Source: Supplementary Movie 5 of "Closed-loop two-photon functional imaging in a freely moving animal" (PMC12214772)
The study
The authors build a two-photon microscope that tracks one neuron in real time while imaging the volume around it, to record from the nervous system of unrestrained Drosophila larvae.

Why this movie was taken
It is a control. Neurons of the R36G02 line in the ventral nerve cord (VNC) carry GFP (green) and mCherry (red), both calcium-insensitive. Data are shown as acquired with tracking, without later registration or intensity correction; the full scan region is shown because the VNC can lie at any orientation. Left: infrared view of the larva with stage motion added back; pink dots mark the approximate tracked position; a white square on the body is a 920 nm laser artefact. Right: GFP (top) and mCherry (bottom), each as a large XY projection with smaller side projections below and to the right; colour bars give photon rate (to 8.7 and 2.3 MHz). Scale bars 1 mm (left), 50 µm (right). Printed clock 2704.3 to 2899.3 s.

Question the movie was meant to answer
How do the position, shape and brightness of the green and red signals behave while the larva moves freely, before correction?

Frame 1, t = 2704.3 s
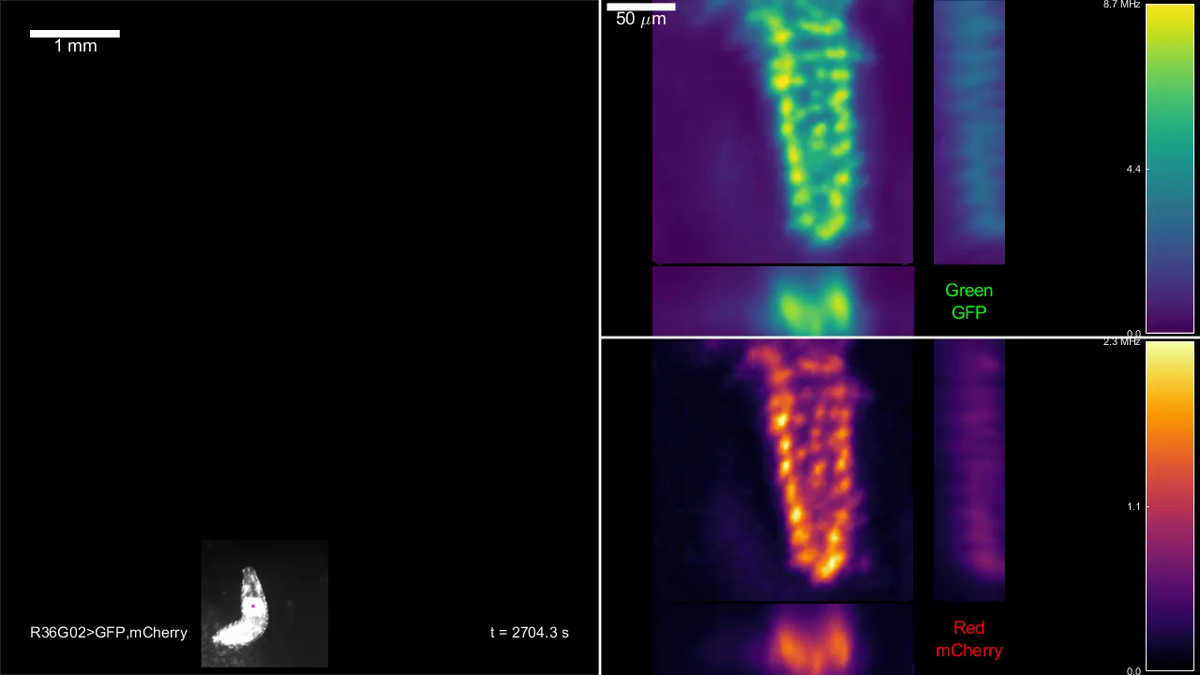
The ventral nerve cord (VNC) is the larva's counterpart of a spinal cord: repeated segmental units, mirrored left and right, that drive the body-wall muscles. During crawling, known from other work, activity passes from segment to segment along the cord as the muscles contract in sequence. R36G02 labels neurons repeated along it, reported elsewhere to include A27h, premotor interneurons that excite motor neurons during forward crawling. Here they carry GFP and mCherry, neither of which reports calcium, so any brightness change during behaviour should come from movement, tissue depth, optics or bleaching rather than firing. The cord sits loosely in a soft body that contracts and bends, so the experiment asks how much the tissue shifts, turns and deforms around one tracked neuron.

At the start the larva is bent through mid-body, and the cord lies straight, tapering to its posterior tip while its anterior part runs out of the scanned volume. Bright spots, probably cell bodies and dense neurite regions, form two lateral rows with smaller ones between, and the end-on projection shows the paired halves. Both proteins mark nearly the same pattern, as expected from co-expression, with mCherry yielding fewer photons. One frame cannot show whether the animal is crawling or pausing.

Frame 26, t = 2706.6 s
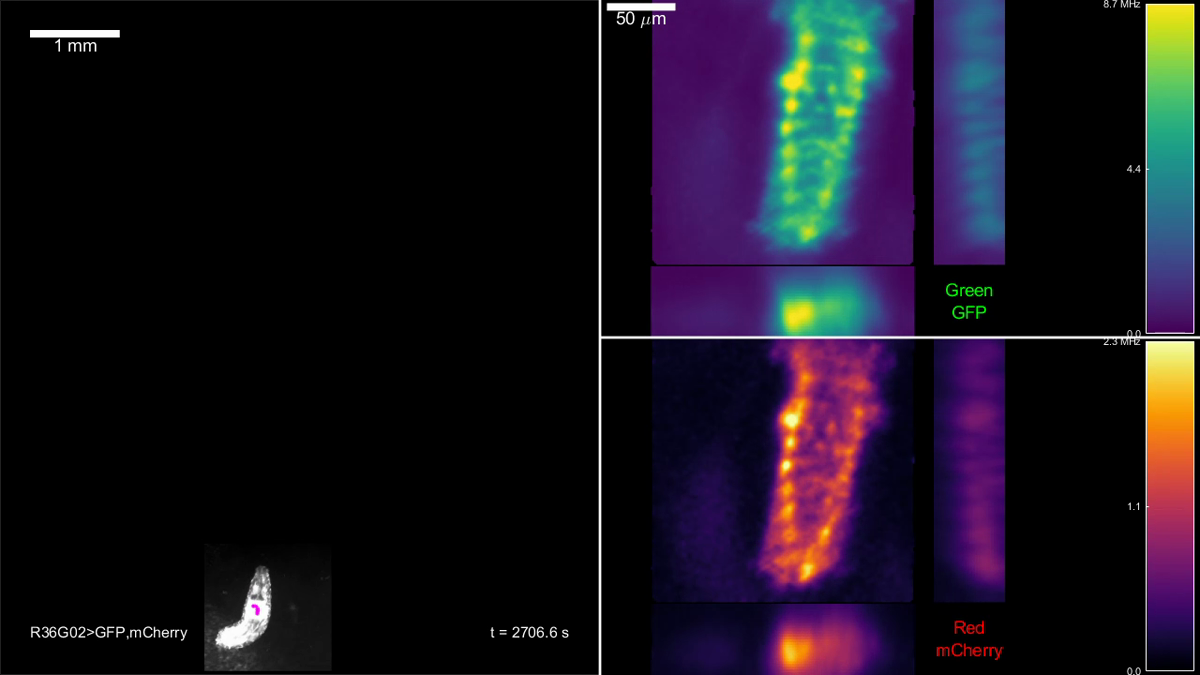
The larva swings its front end to the other side, and the cord turns and rolls with it. For about the first second the cord holds still and both halves stay sharp and matched. From about 2705.5 s it begins to roll about its long axis, and by 2706.6 s its anterior-posterior axis has swung in the same direction as the front of the body. The body wall probably drags the cord through its nerve roots and surrounding tissue. The short, hooked track fits a turn or head sweep better than a crawling stride.

End-on, the two equal halves become one compact bright half and one dim, smeared half, while the lateral row on the dim side loses definition. GFP and mCherry change together. Because neither senses calcium, this left-right asymmetry, including the one anterior spot that brightens, probably comes from tilt, depth, overlap in projection and motion blur. In a single-colour calcium recording, it could pass for one-sided activity.

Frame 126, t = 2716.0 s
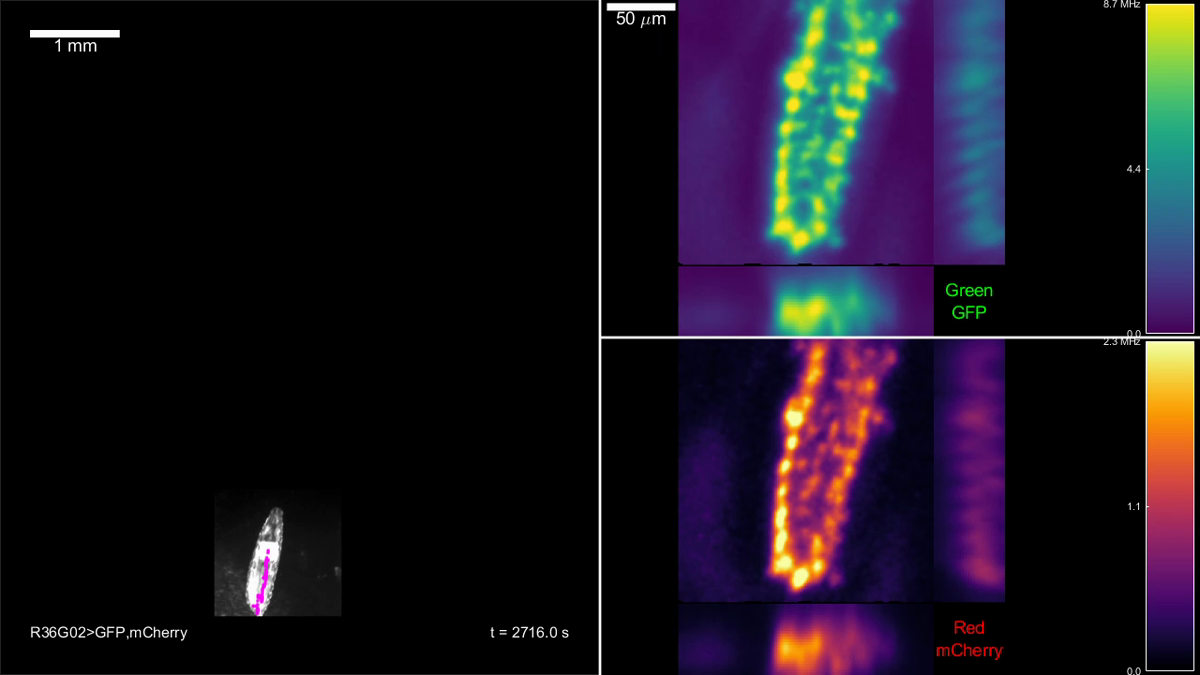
The larva straightens out of its turn and crawls forward in regular strides. The tail lines up behind the head by about 2709.6 s, and the tracked neuron travels roughly 0.6 mm along the body axis, head end leading, in five near-equal steps of 0.11-0.14 mm. Each step takes about a second or less, starting at 2706.6, 2708.8, 2711.1, 2713.3 and 2715.6 s, so the stride period is about 2.2 s. Such even steps fit one peristaltic wave each, as known for larval crawling, although no muscle is labelled here.

The cord goes through one cycle per stride. Before each step it dims, and its weaker half and posterior tip smear, most clearly near 2708.4, 2710.7, 2712.9 and 2715.2 s; the beads return within about a second of the step. The bright anterior spot stays compact throughout, so the rest of the cord probably moves relative to better-stabilised tissue. GFP and mCherry fade and recover together, as expected from motion rather than bleaching or firing.

The left-right asymmetry nearly vanishes at 2707.3 s, returns by about 2708.5 s, and then remains even when individual spots are sharp. This favours a roll and depth difference over motion blur as its main cause.

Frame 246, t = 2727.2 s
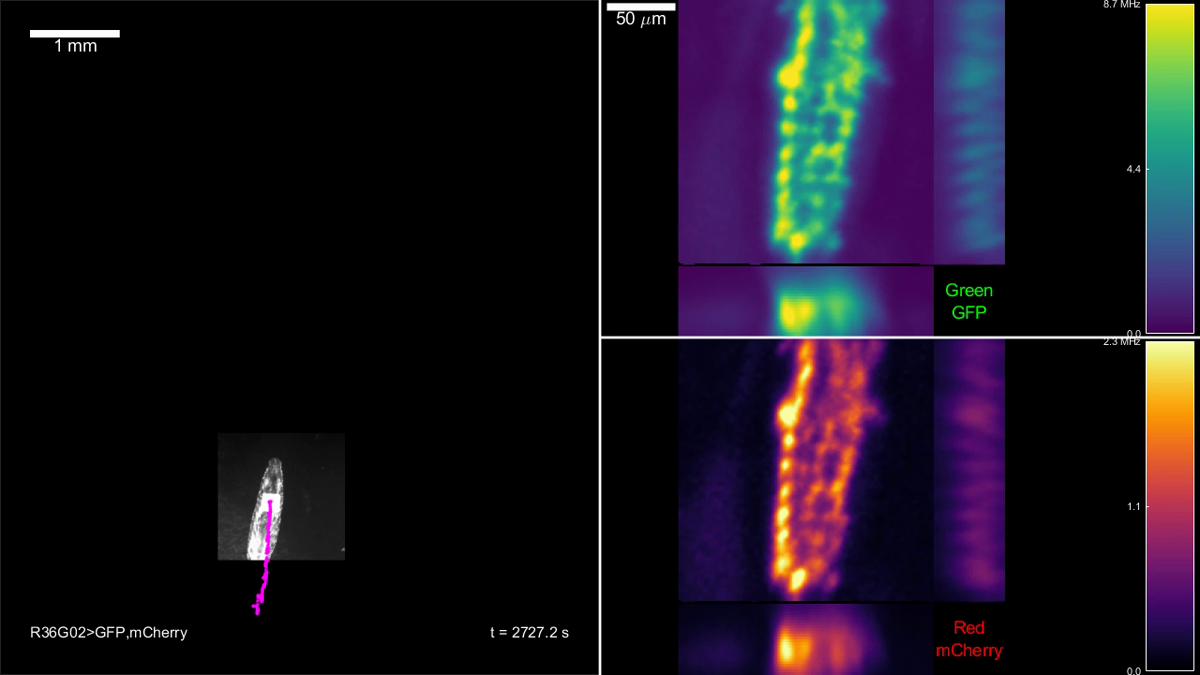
The larva keeps crawling forward in regular strides, with head leading and body nearly straight. The tracked neuron gains about 0.55 mm in 11 s, finishing one step and then taking four more of 0.12-0.13 mm from 2717.8, 2720.1, 2722.7 and 2724.9 s. The stride period stretches slightly, from about 2.2 to 2.7 s. The short holds between steps are part of each stride, not pauses in crawling.

The cord repeats the same cycle each time. GFP and mCherry dim first, about half a second before the step, and smearing peaks as the step begins, most strongly at the posterior tip at 2717.8 s. About a second later the repeated spots and the cross-links between the lateral rows are sharp again. The tip swings sideways by about 8-9 µm in each cycle. Blur therefore follows the phase of the stride rather than net speed, and local displacement of the cord, perhaps as muscles contract nearby, is its likely cause.

At 2727.2 s the dimmer half has faded again and the cord looks slightly narrower, as the next cycle begins. The brighter row stays intense, so bleaching is not obvious over this interval.

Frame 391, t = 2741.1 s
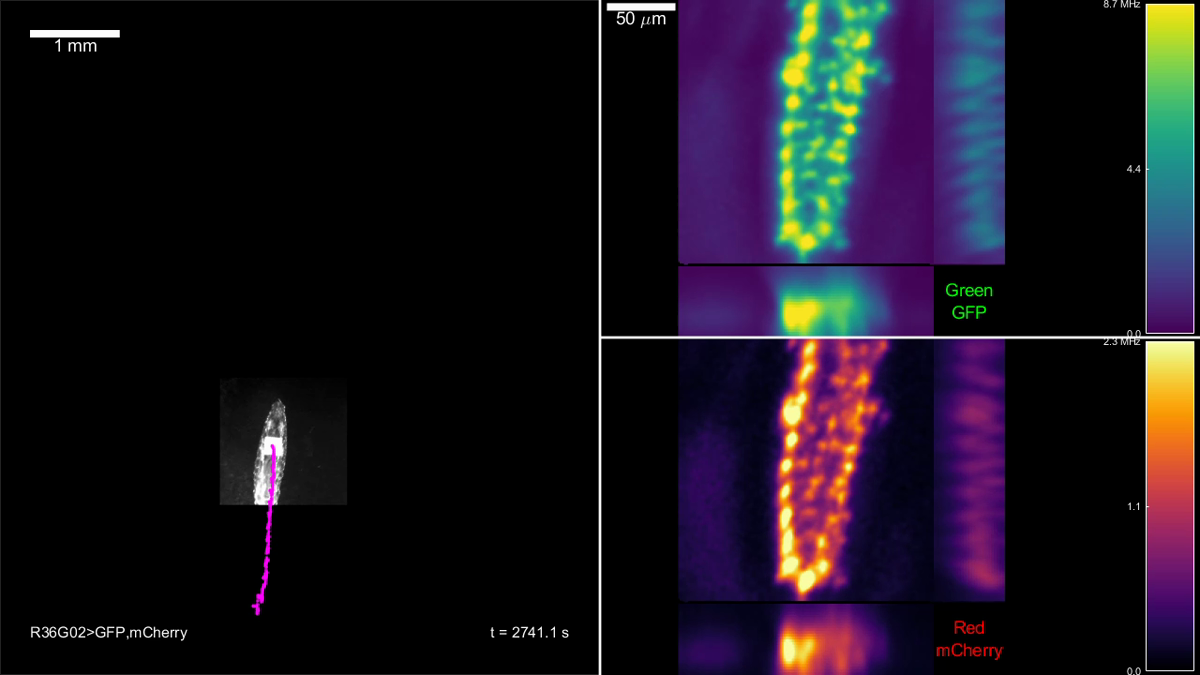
The larva keeps crawling forward in a nearly straight line, but its strides come less often. The tracked neuron advances about 0.6 mm in 14 s in five steps of roughly 0.12 mm, starting at 2727.6, 2730.2, 2733.6, 2736.2 and 2739.6 s. The stride period lengthens from about 2.6 to 3.4 s while the advance per stride barely falls, so the larva slows mainly by stepping less often.

The cord dims and its weaker half runs into streaks once before each step, for example near 2733.2, 2736.2 and 2738.8-2739.6 s, and distinct spots return on both sides about 1-1.5 s after the step begins, as at 2741.1 s. The posterior tip swings sideways by 5-10 µm in each cycle. Such quick, shared recovery in GFP and mCherry fits stride-linked cord movement or a small tilt, and argues against bleaching as the cause of the dimming.

End-on, one half still outshines the other, so the roll probably persists, even though the dimmer half is better resolved in each sharp phase.

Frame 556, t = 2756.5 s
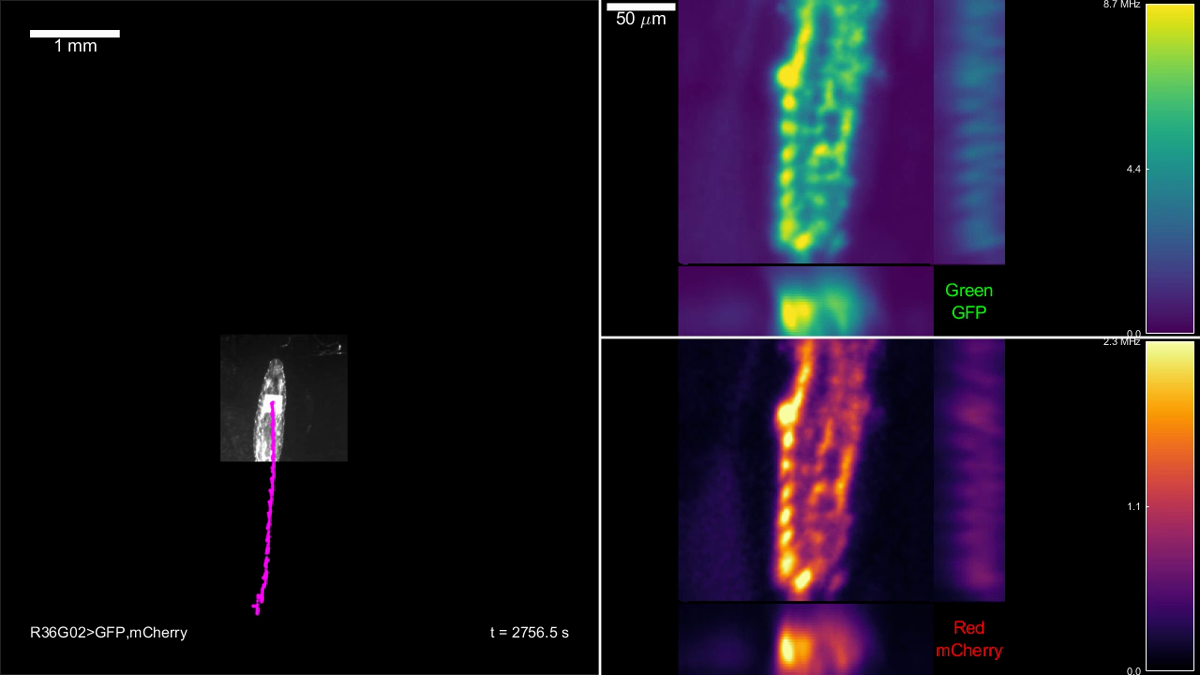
The larva keeps crawling forward on the same straight heading with slower strides: the tracked neuron advances nearly 0.5 mm in 15 s in four steps of 0.10-0.12 mm, starting at 2742.6, 2745.9, 2749.7 and 2753.1 s. The stride period reaches 3-4 s, so stepping slows more than the advance per stride shrinks.

The cord is displaced once per stride. Near 2742.6, 2745.9, 2749.7 and 2753.5 s its dimmer half smears, and by 2756.5 s, ahead of the next step, that half has run into lengthwise streaks again while the brighter row keeps separate beads toward the tail. In each cycle the tip swings sideways by 8-9 µm, the cord looks a few micrometres narrower, and its posterior part shifts about 2-3 µm in depth while the anterior part shifts less than 1 µm. The cord therefore seems to tilt along its length as well as rock sideways, which explains why different parts blur differently. The distance from the bright anterior spot to the tip hardly changes, so lengthwise stretching gets little support.

The narrowing and the clearer end-on gap between halves at 2756.5 s belong to this repeated cycle rather than to a new lasting roll. GFP and mCherry again change together.

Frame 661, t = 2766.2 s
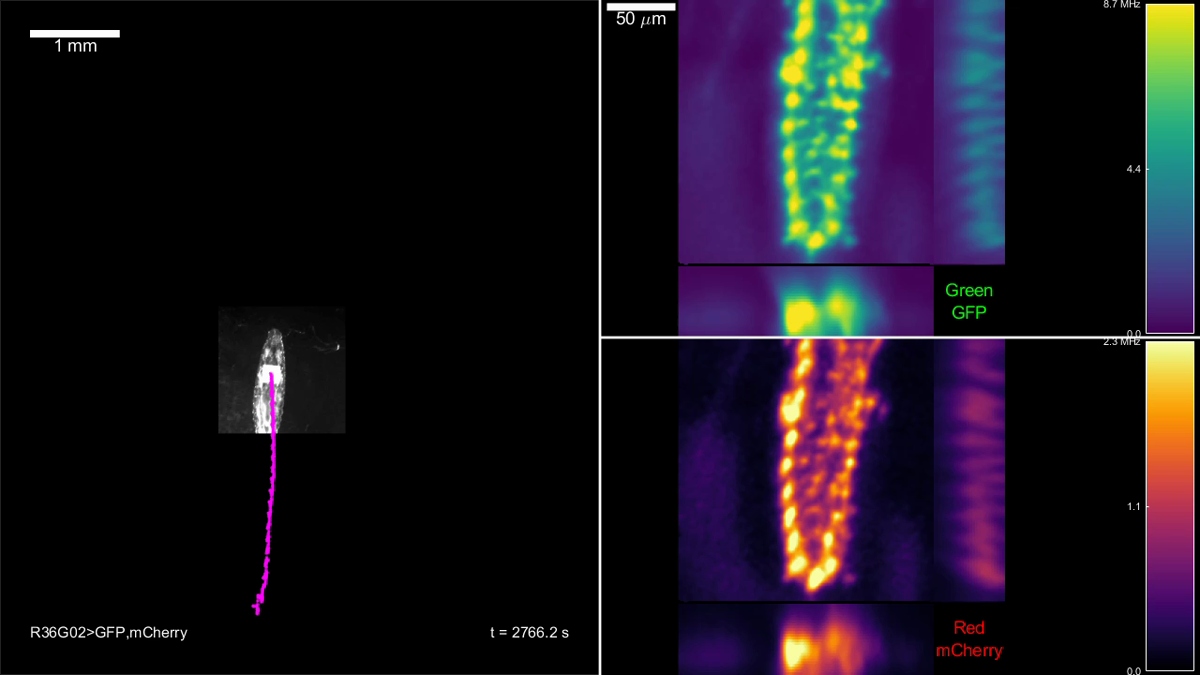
The larva keeps stepping forward on the same heading, the tracked neuron advancing about 0.3 mm in 10 s in three strides that start at 2757.2, 2761.0 and 2764.7 s. The stride period is now close to 4 s and each stride gains about 0.11 mm.

The cord moves between two recognisable states once per stride. By 2758.0 s the dimmer half has resolved into separate spots and the paired bright spots near the posterior tip stand out. That half dims and smears by about 2760.6 s, is clear again by 2762.5 s, and at 2764.3 s the streaked half and merged anterior row closely repeat the 2756.5 s pattern, both gone by 2766.2 s. Each displaced state comes just before a forward step. This supports a repeated, elastic displacement tied to the stride, with the tip swinging about 9-10 µm sideways and the posterior cord shifting about 3 µm in depth.

End-on, the weaker half brightens whenever its spots sharpen, yet the other half stays brighter, consistent with a tilt that outlasts single strides. GFP and mCherry recover together, again arguing against bleaching as the cause of the dimming.

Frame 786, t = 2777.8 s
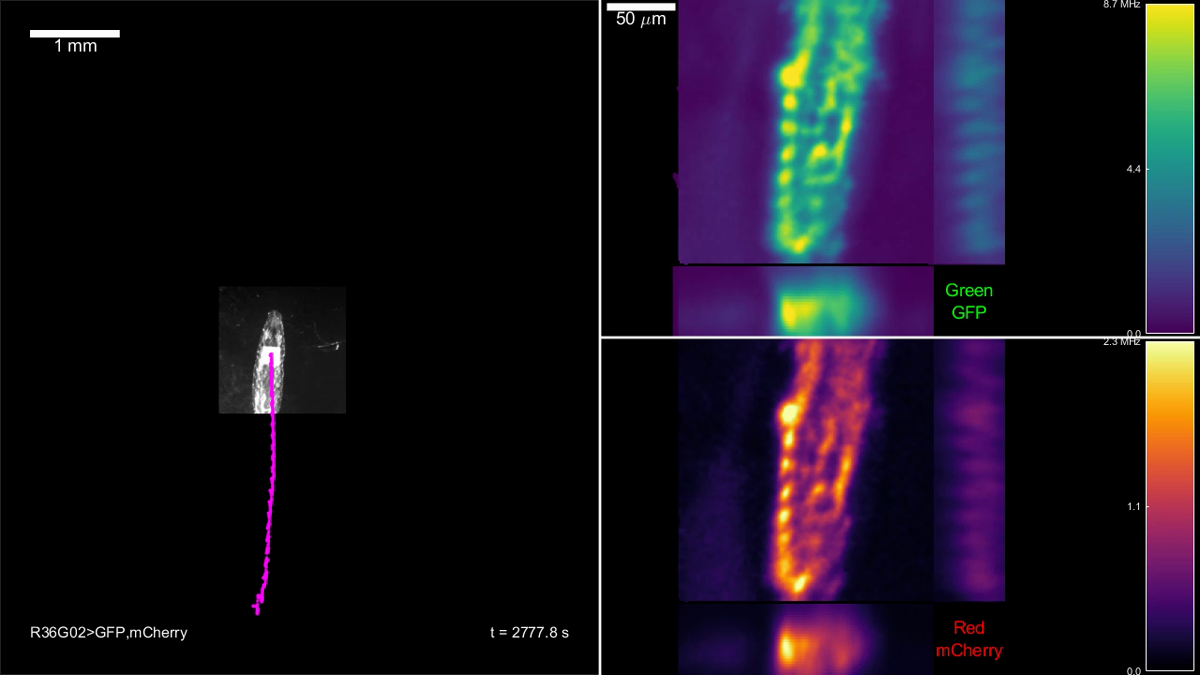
The larva crawls on along the same heading but with still longer strides: the tracked neuron advances only about 0.2 mm in 12 s, in two strides starting at 2769.2 and 2773.7 s, 4.5 s apart and about 0.1 mm each. The cord makes one excursion before each step. The dimmer half smears near 2768.1-2768.8 and 2772.6-2773.3 s, the tip swings about 10 µm sideways, and beads return within about 2 s of the step. Because strides are slower, the cord now spends most of each cycle in its sharp resting shape.

The strongest of these excursions is under way at 2777.8 s, ahead of the next step. The posterior tip has swung sideways by roughly 10-15 µm around the nearly stationary bright anterior spot, and the dimmer half is streaked. The spot-to-tip distance hardly changes, which favours pivoting or shear over lengthwise stretch. This time the brighter row also dims, though its beads remain distinct. GFP and mCherry fall together within 2 s, too abruptly for ordinary gradual bleaching, so altered depth, tilt and motion blur are likelier causes.

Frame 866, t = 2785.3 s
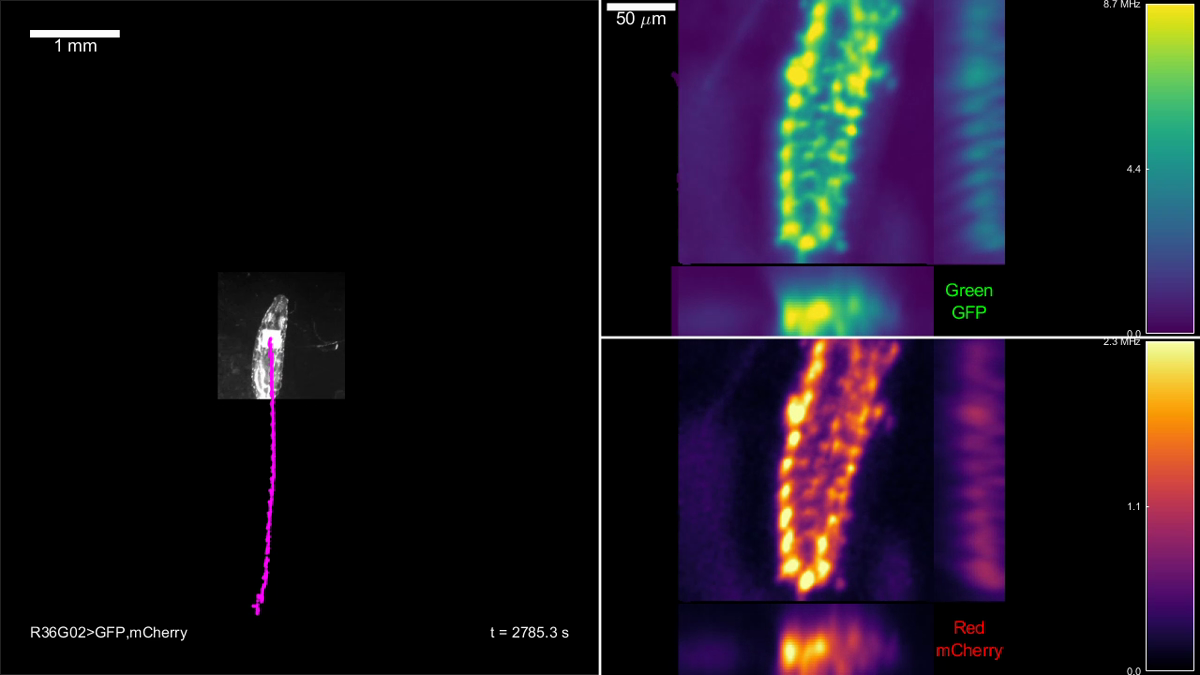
The larva takes two slow strides, bending its head briefly aside during the second, and its cord completes one reversible excursion for each. The tracked neuron gains about 0.17 mm in all, in steps from 2778.6 and 2784.2 s, 5.6 s apart. The posterior tip and dimmer half spring back to sharp beads by 2779.3 s, as the first step proceeds. At 2783.1 s, before the second step, the streaks return in nearly the same pattern as at 2777.8 s, then resolve once the neuron moves forward. So close a repeat, one stride later, favours an elastic shift between preferred positions driven by the crawling cycle.

The head bends aside at about 2784.2-2784.9 s and has mostly straightened by 2785.3 s, but the cord keeps leaning about 5° further toward that side, its beads still distinct. The end-on bright half now splits into two peaks beside a dimmer remainder. A leaning cord mixes segments and halves in that projection, so this need not mean a new roll. GFP and mCherry change together and recover fully, with no sign of lasting bleaching.

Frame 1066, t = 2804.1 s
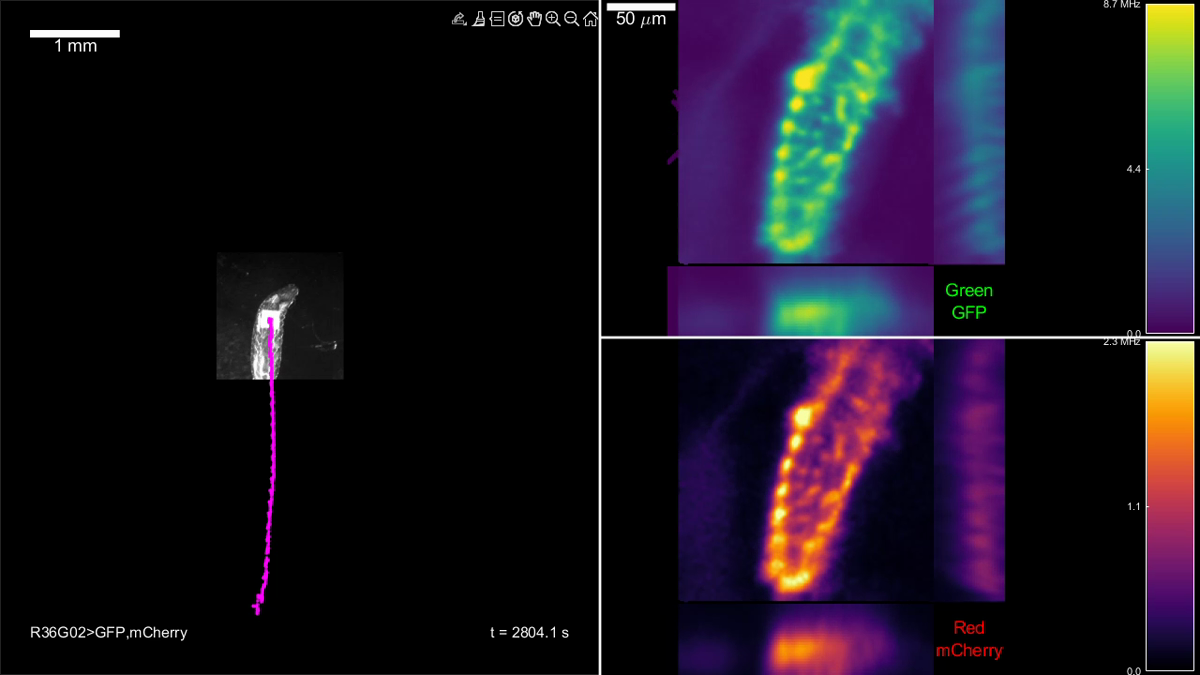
The larva takes two slow strides, then swings its front end sharply aside, and the cord follows with a turn and a bend. The tracked neuron advances about 0.2 mm in 19 s, mainly in steps from 2790.2 and 2796.2 s, 6 s apart. Before each step, near 2788.7-2789.5 and 2795.1-2795.9 s, the cord is displaced, with its tip swung aside by about 14 µm and its weaker half streaked; sharp beads return as the step is completed. The cycle therefore keeps pace with the strides as they slow.

A third displacement near 2801.5 s ends differently. Beads return by about 2802.6-2803.0 s without a forward step, and the head then sweeps aside from about 2803 s, so the larva seems to interrupt its stride to turn. The anterior cord leans the same way and blurs while the posterior tip swings opposite, a roughly 10° pivot near the bright anterior spot, and the neuron starts forward only from about 2803.7 s. The body wall probably pulls the anterior cord through its attachments. GFP and mCherry dim together, and the separate end-on peaks merge, as expected from tilt, overlap and motion blur rather than activity.

